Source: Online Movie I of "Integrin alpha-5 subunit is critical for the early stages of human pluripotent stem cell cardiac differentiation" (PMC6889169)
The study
The authors differentiate human embryonic stem cells towards heart muscle cells, profile integrins (receptors for the extracellular matrix) at several stages, and use doxycycline-inducible CRISPRi to lower the integrin alpha-5 subunit and test what it does.

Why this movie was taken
It shows the culture without doxycycline at day 15 of the protocol, through a 4X objective; other movies show a 10X view and doxycycline-treated cells. The cells are from the HES3 NKX2-5-eGFP reporter line, in which green fluorescence (eGFP) reports activity of the cardiac gene NKX2-5. It is not certain whether this is the parent reporter line or the CRISPRi line left untreated. There is one field of view at a time: the first frame is in transmitted light (grey) and the last is in green fluorescence. No clock or scale bar is printed, and the frame interval is not stated for this movie.

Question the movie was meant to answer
At day 15, what does the culture look like, where is the reporter expressed and how is it arranged, and is there any movement?

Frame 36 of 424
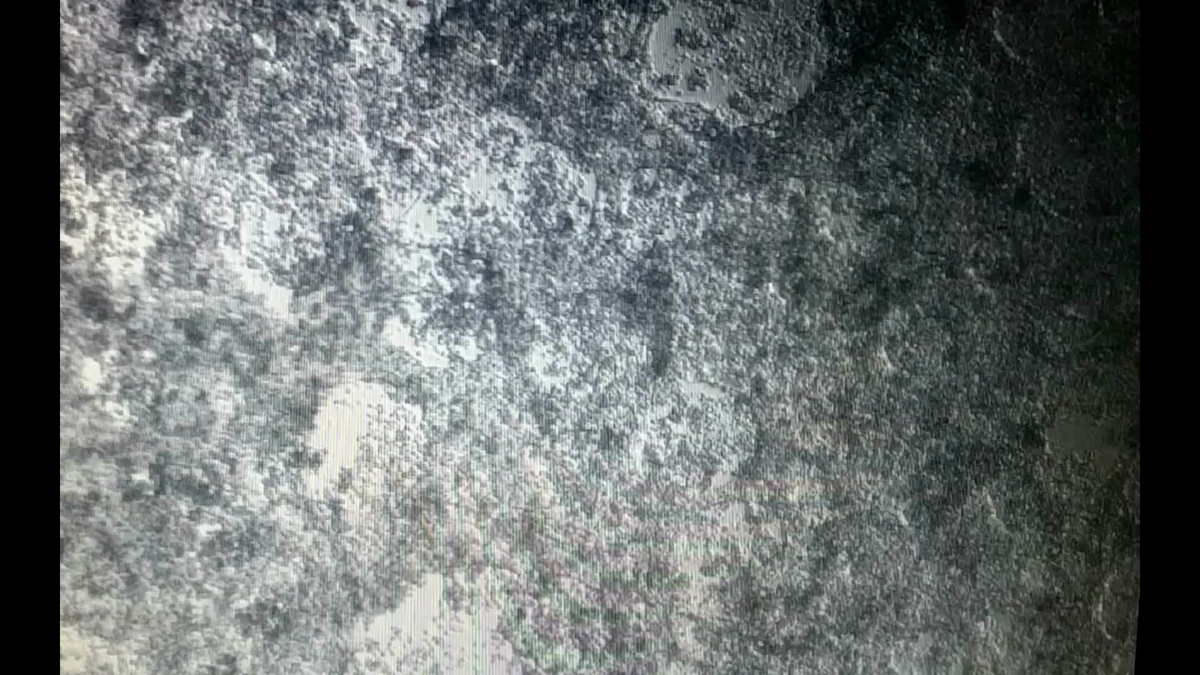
By day 15 these human embryonic stem cells have been steered through mesoderm towards heart muscle, and the culture has become a dense, uneven, near-continuous sheet. Cells pack it closely with ridges and darker, probably multilayered patches, interrupted by rounded or irregular clearings where cells are sparse or missing. Those gaps could reflect tissue pulling together under its own tension, cell loss during differentiation, or patchy attachment; one frame cannot separate these.

In such cultures, cardiomyocytes usually sit among non-muscle cells. Pacemaker-like activity spreads through gap junctions, calcium rises in each myocyte, and sarcomeres shorten, so coupled regions twitch together. Integrins link that contractile machinery to the matrix: alpha-5, paired with beta-1, binds fibronectin and supports adhesion, survival and signalling, including in early mesoderm. The study lowers alpha-5 with doxycycline-induced CRISPRi; this culture received no doxycycline, so it shows what differentiation yields when knockdown is not induced.

Transmitted light reveals architecture but not identity, so I cannot yet say which cells are cardiac; the NKX2-5-eGFP reporter should address that later. Nor can a still frame show beating. The test is whether patches of the sheet shorten and relax rhythmically against their neighbours, rather than the whole field shifting.

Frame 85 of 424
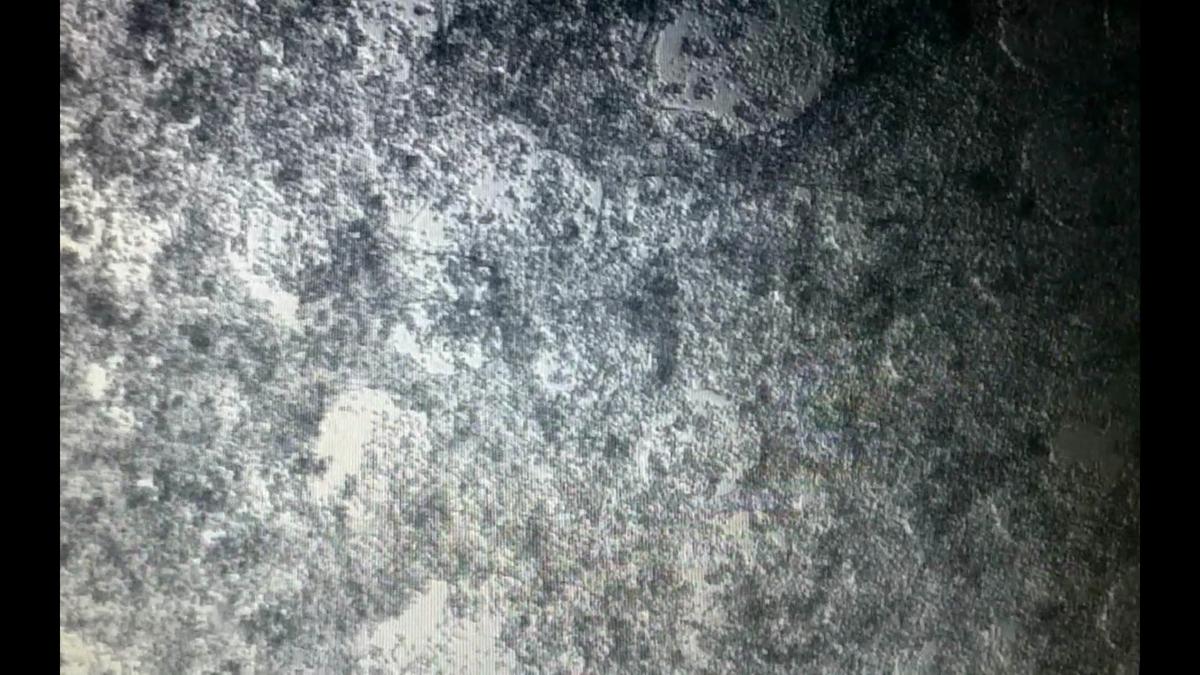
The sheet is beating, and the shortening travels through it rather than striking everywhere at once. Tissue beyond the narrow gaps shortens first. About 10 frames later the two gaps and the large clearing between the dense patches narrow, then the middle of the sheet draws in, and the opposite side shortens some 20 to 25 frames after the start. The gaps lose about a quarter of their open area or more around frames 46 and 70 and are widest again near 58 and 82, a repeat of about 24 frames. The whole field also drifts, but drift alone would not change a gap's width or stagger the regions.

This order fits excitation passing from cardiomyocyte to cardiomyocyte, each calcium rise driving sarcomere shortening and its removal letting the tissue recoil. Slow crawling or one-way retraction would not reverse like this. In other human cardiomyocyte sheets the mechanical order does not always follow the electrical one (PMC7511828), so conduction is an inference. Because the gaps return to nearly the same shape, the cells have probably kept their attachments to the matrix and to each other. Neighbouring tissue may only be tugged passively, so movement does not mark every cell as muscle. Without a frame interval, I cannot give a beat rate.

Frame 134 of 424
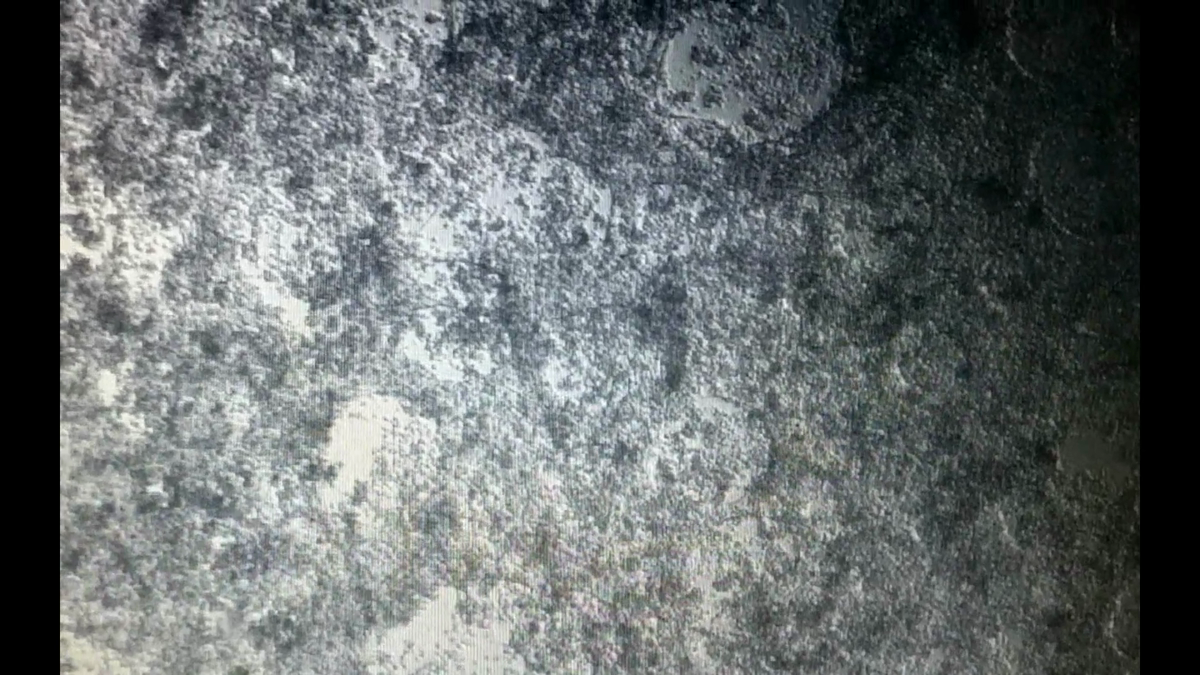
The sheet completes two more contractions, so the beating is regular. The two narrow gaps are smallest around frames 94–97 and 116–121 and widest near 107 and 130, a repeat of about 24 frames; each time they lose about a quarter to a third of their open area but never shut. The large clearing is pulled towards the centre of the sheet and springs back. The round clearing further away barely joins in, yet the shortening is not confined to the gap region: it again starts in the tissue beyond the gaps, passes through them and ends on the opposite side of the sheet. The round clearing may lie in firmly anchored or non-muscle tissue.

The gaps narrow a little faster than they widen, over roughly 8 frames against 10 or more. That fits muscle, in which calcium release drives shortening quickly while relaxation waits for calcium to be pumped away. It is not a clean measure of relaxation, because the gaps are widest just as tissue upstream shortens again, and that tissue probably helps pull them open. The steady repetition suggests one dominant rhythm, but the earliest shortening lies at the edge of the view, so I cannot see where a beat starts. I see no tearing or detachment.

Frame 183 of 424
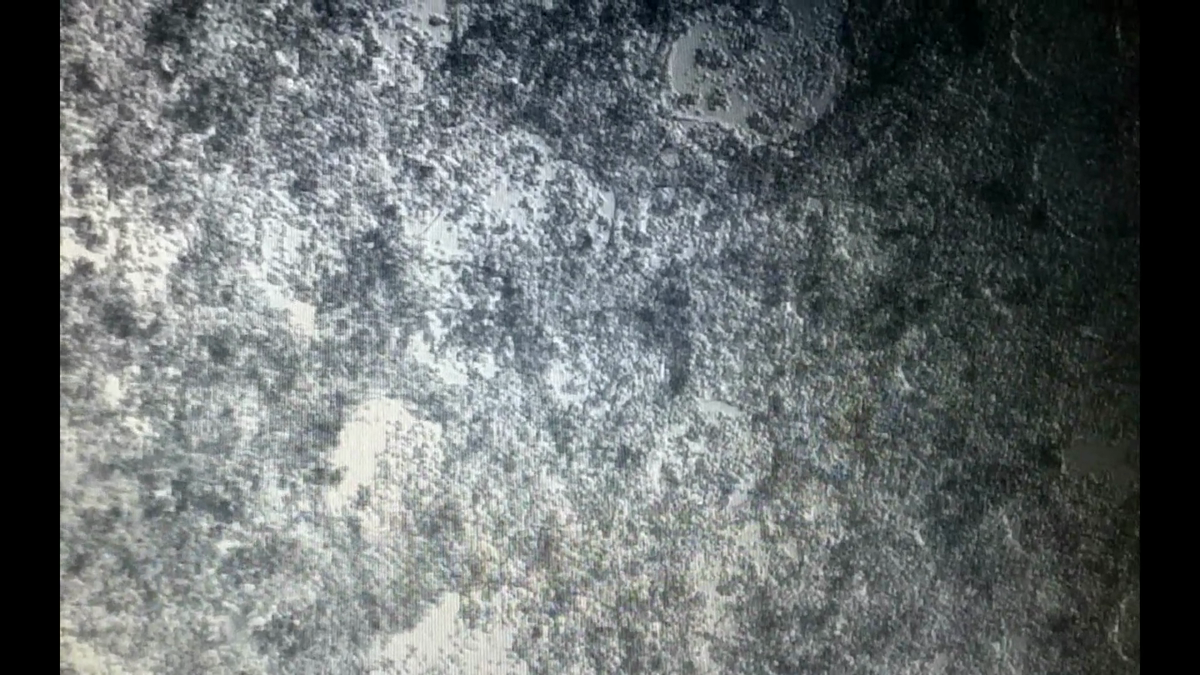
The sheet keeps beating without visible fatigue. Beside the large clearing, the two narrow gaps are smallest around frames 140 and 164 and widest near 153 and 178, keeping the repeat of about 24 frames. In the current frame they are already narrowing again, so a third contraction is under way. Each closure removes about a quarter to a third of the gaps' open area, as before, so the force reaching this tissue has not obviously changed.

The contraction again moves across the sheet, from tissue beyond the gaps, through the gaps and the middle, to the opposite side, while the round clearing mostly keeps its shape. Such a constant order is expected if each beat spreads from the same side through gap junctions; independent patches would be unlikely to keep the same delays. Pure passive dragging could still account for some of the smaller motions.

Returning to a similar layout after each pull suggests elastic recoil and adhesions that hold, probably including integrin–matrix contacts. Whether the shortening cells express NKX2-5 remains untested here.

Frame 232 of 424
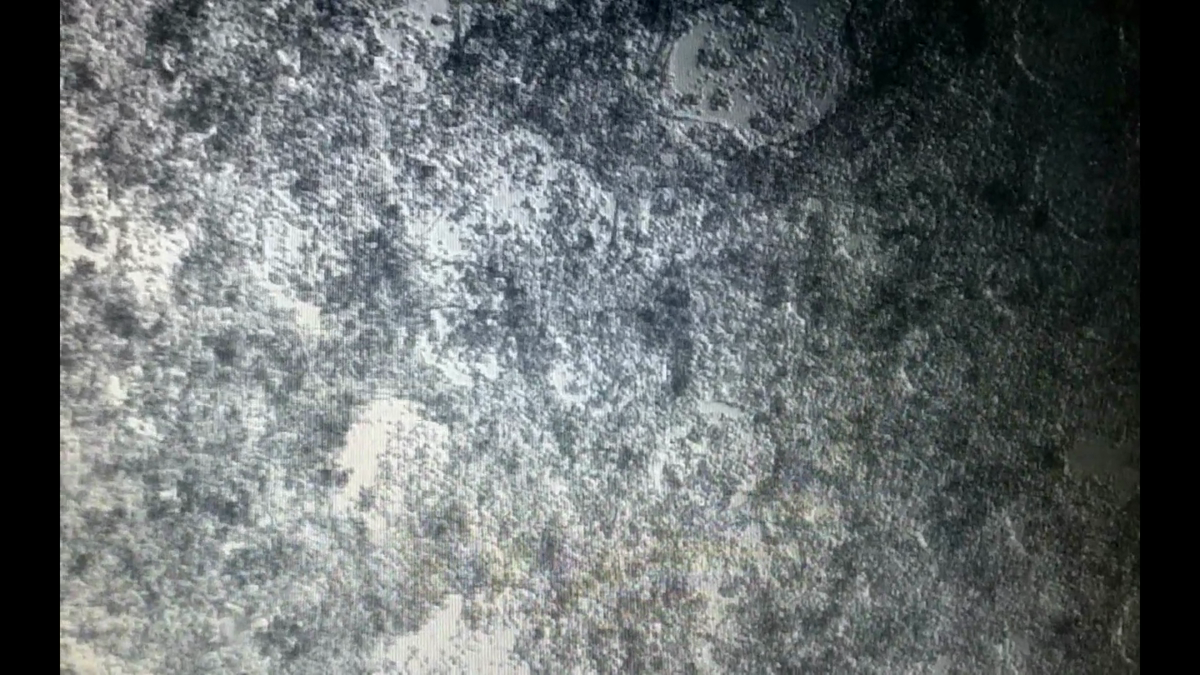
The sheet completes two more beats and is well into a third, at an unchanged repeat of about 24 frames. The gaps are smallest near frames 187 and 211 and widest near 201 and 225. In each beat, the dense tissue beside the large clearing is pulled towards the middle of the sheet, the two narrow gaps shrink, and the tissue then returns. The partly closed gaps of the previous frame belonged to a contraction in progress, because they shrank further before reopening. In the current frame one gap is already about as narrow as it gets, while the gap nearer the middle is still closing.

That short lag is one step of the larger sequence: tissue beyond the gaps shortens first, the gap region next, the middle soon after, and the opposite side last. Excitation spreading through gap junctions would give this order; mechanical dragging between neighbours may add to it. The steady interval and constant order favour one dominant rhythm over independent, irregularly firing patches. The similar pull on each beat argues against the progressive weakening that fatigue or detachment would cause.

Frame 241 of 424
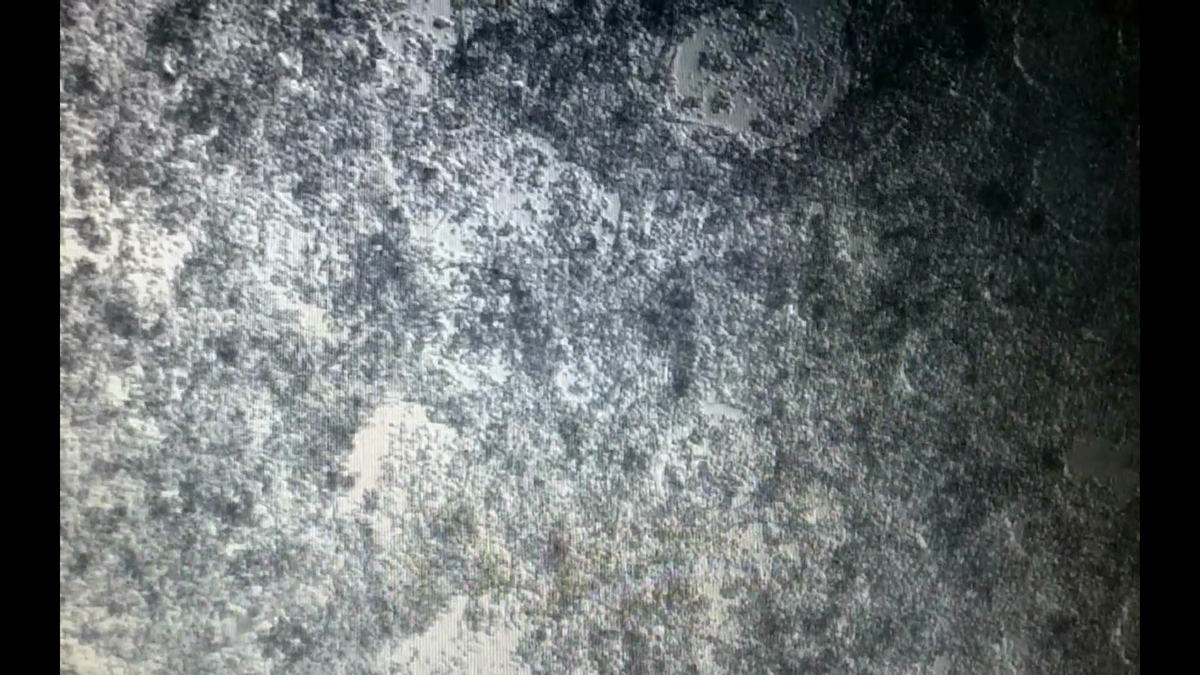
The dense tissue passes through peak shortening and has only begun to let go. One narrow gap is already at its smallest at the start, the gap nearer the middle reaches its smallest around frame 234, and both stay pinched for several frames. By the current frame they have regained only a small part of their width, while the large clearing's cell-lined edge has just started to move back. The round clearing further away hardly shifts.

The held narrowing fits cardiomyocytes kept short while their calcium is still raised, before pumps return it to stores and out of the cell and cross-bridges detach. The slow start of reopening shows that this part of the sheet is not yet at rest. In the beats before this one, the gaps became widest only when tissue beyond them shortened again, so recoil of stretched cells and matrix is probably only part of what reopens them.

The previous frame was therefore close to peak shortening here, and this short stretch ends before the relaxation is complete.

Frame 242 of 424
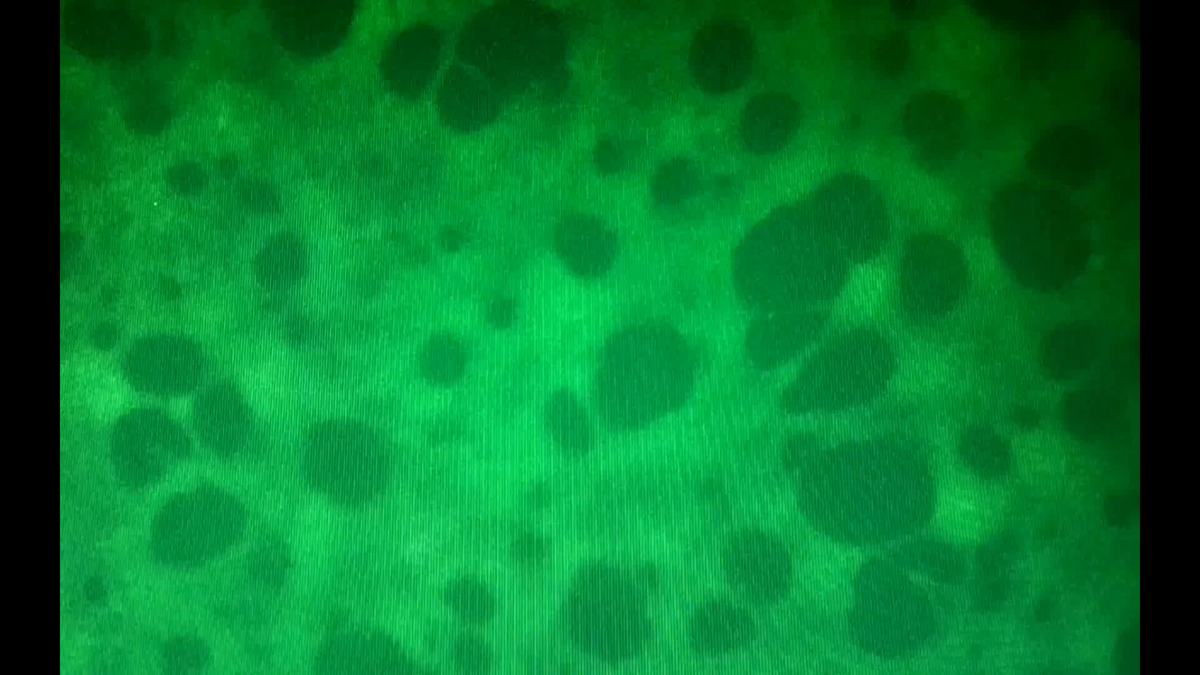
At day 15 the NKX2-5-eGFP reporter is active across most of the tissue, so much of this culture has taken on a cardiac identity. NKX2-5 encodes a transcription factor of cardiac progenitors and cardiomyocytes; the eGFP signal fills a nearly continuous network, with thin strands bridging neighbouring rounded, reporter-poor islands. This appears because the view switched to fluorescence, not because the gene has just turned on. Uneven illumination and tissue thickness prevent reading brightness as expression per cell.

The islands could be cell-free openings or patches of NKX2-5-negative cells. Their smooth outlines and the taut-looking strands suggest a cohesive sheet under tension. Many have no matching clearing in the previous view, so this is either a different field or some islands contain unlabelled cells.

The continuous network would suit coordinated beating, but I cannot yet assign the earlier contractions to reporter-positive cells. The test is whether these strands and island edges move rhythmically.

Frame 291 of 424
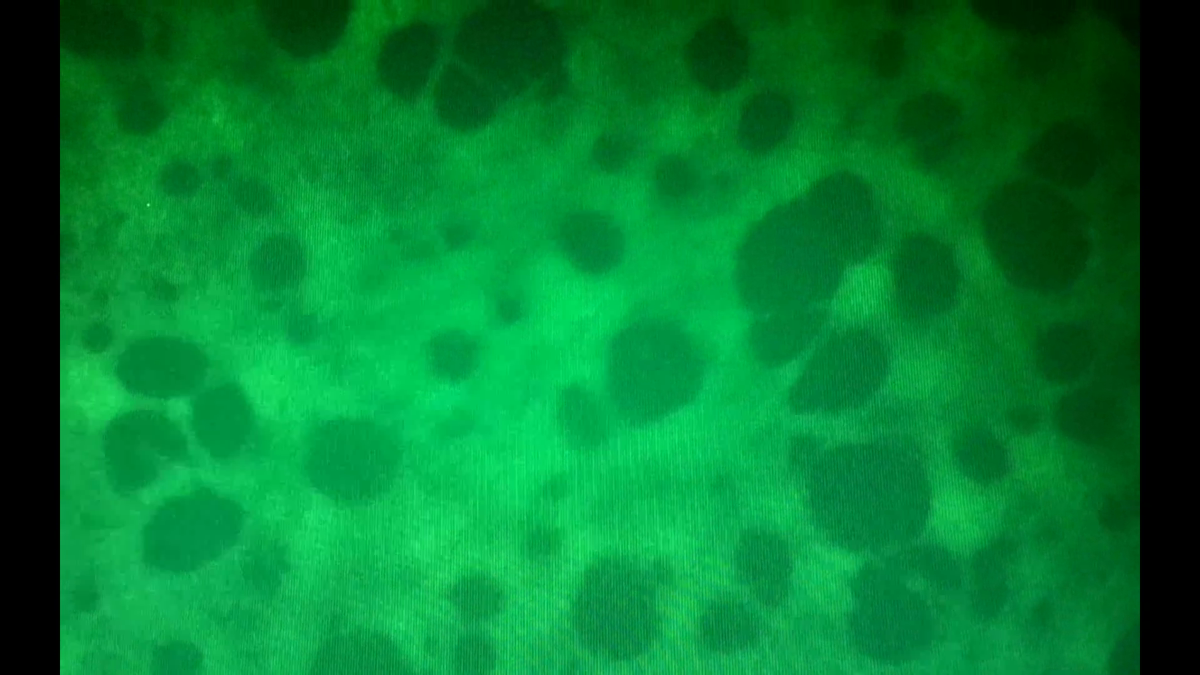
The NKX2-5-eGFP-positive tissue is beating, which was the test left open in the last note. The central reporter-poor island swings toward the large lobed island and back while its outline changes from a tilted oval to a rounder form, and its distance from the round island near the far cluster lengthens and shortens by several per cent. A drift of the whole field would not change these spacings. The layout repeats about every 24 frames over two beats, the same rhythm as in transmitted light, with no sign of a faster beat in between.

The shortening moves through the network in order. Islands of the far cluster and the round island beside them narrow near frames 261 and 283–286, while the central island is being stretched into its oval. The central island narrows about 8 to 10 frames after the cluster, and the large islands soon after that. Cardiomyocytes in the reporter-positive network are probably passing excitation through gap junctions, each region stretching its neighbours before they shorten. Thin strands stay attached throughout, so the sheet is transmitting force. Some positive cells may still be dragged passively, because NKX2-5 activity marks cardiac identity rather than contraction.

The reporter pattern itself is unchanged, as expected for a stable protein over a few beats.

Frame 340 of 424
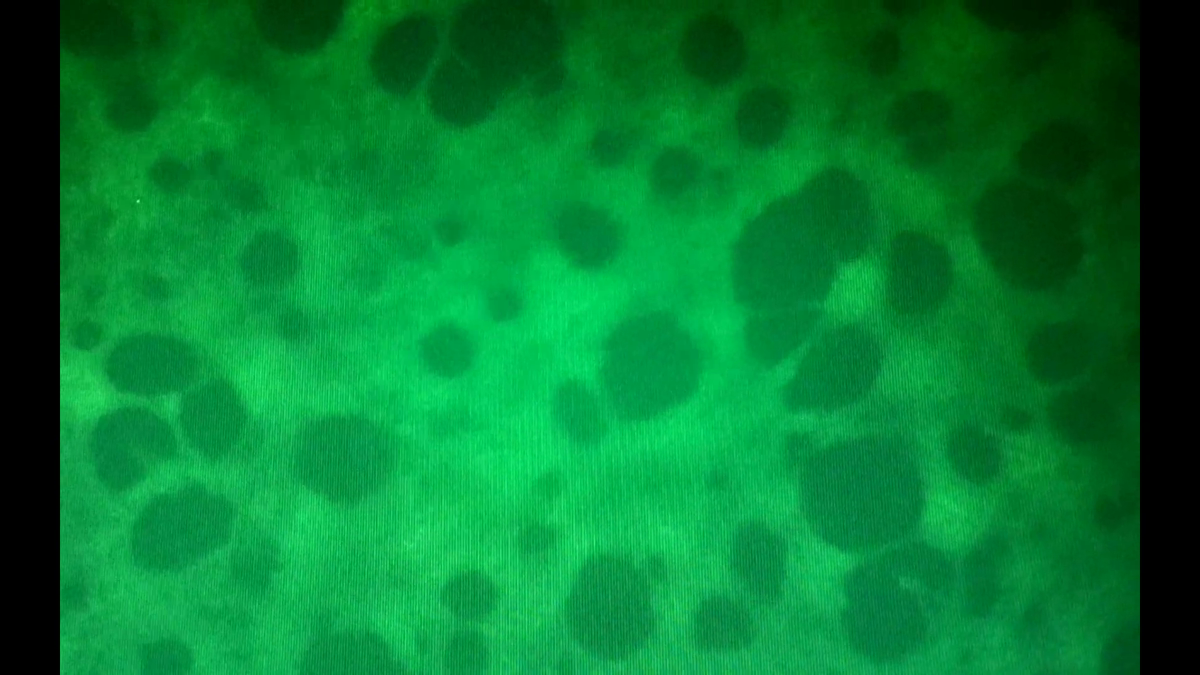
The NKX2-5-eGFP-positive sheet completes two more beats, and different regions shorten at different times in the same order. In each cycle, the far cluster's islands and the round island beside them narrow first, near frames 310 and 334, while the central island is drawn out into a tilted oval. About 7 frames later the cluster has widened again and the central island is rounder and narrower; the large islands beyond it narrow and draw closer to it soon after. Tissue at the edge beyond the large islands shortens last, about 18 frames after the cluster side.

This order fits excitation passing through gap junctions from the cluster side, with early-firing cardiomyocytes stretching their neighbours before those shorten. Shortening is staggered over most of the 24-frame repeat, so the next beat reaches the cluster soon after the last one leaves the far edge, and no moment is a rest for the whole sheet. Passive dragging may shape the motion locally, and the origin of the wave lies outside what I can see.

Islands return to nearly the same shapes and the thin strands hold, apart from a slight whole-field drift, so adhesions still appear to bear the load.

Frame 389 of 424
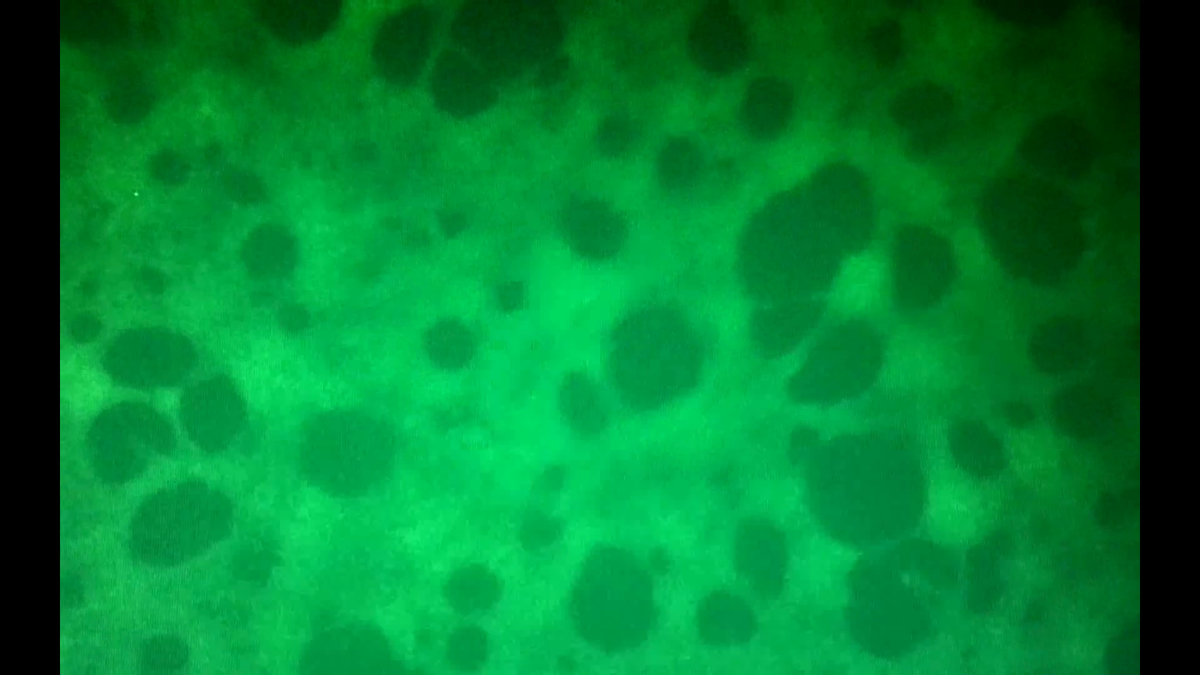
The NKX2-5-eGFP-positive sheet completes two more cycles of about 24 frames and ends almost where it began, so rhythm and recoil are unchanged. The interval opens partway through a beat: the cluster has already shortened, and the central and large islands narrow at about frames 341–344. The cluster's islands and the round island beside them then narrow near 355–358, stretching the central island into its oval; the central island narrows near 364 and the large islands near 365–370. The same order follows once more, with the cluster near 379–382 and the central and large islands near 388–390.

The large islands' early shortening is thus the tail of one wave, and the cluster's shortening is the head of the next. The constant delays fit a wave of excitation that enters from the cluster side and crosses the sheet once per beat. It could come from a pacemaker region out of view or from a wave circulating in a larger loop; in rings of human stem-cell-derived cardiomyocytes such re-entrant waves arise spontaneously (PMC7070090). Nothing here separates the two.

The thin strands still hold between islands, so cell–cell and matrix attachments continue to carry the load. Reporter-poor islands reshape without visibly driving the motion, probably as passive inclusions.

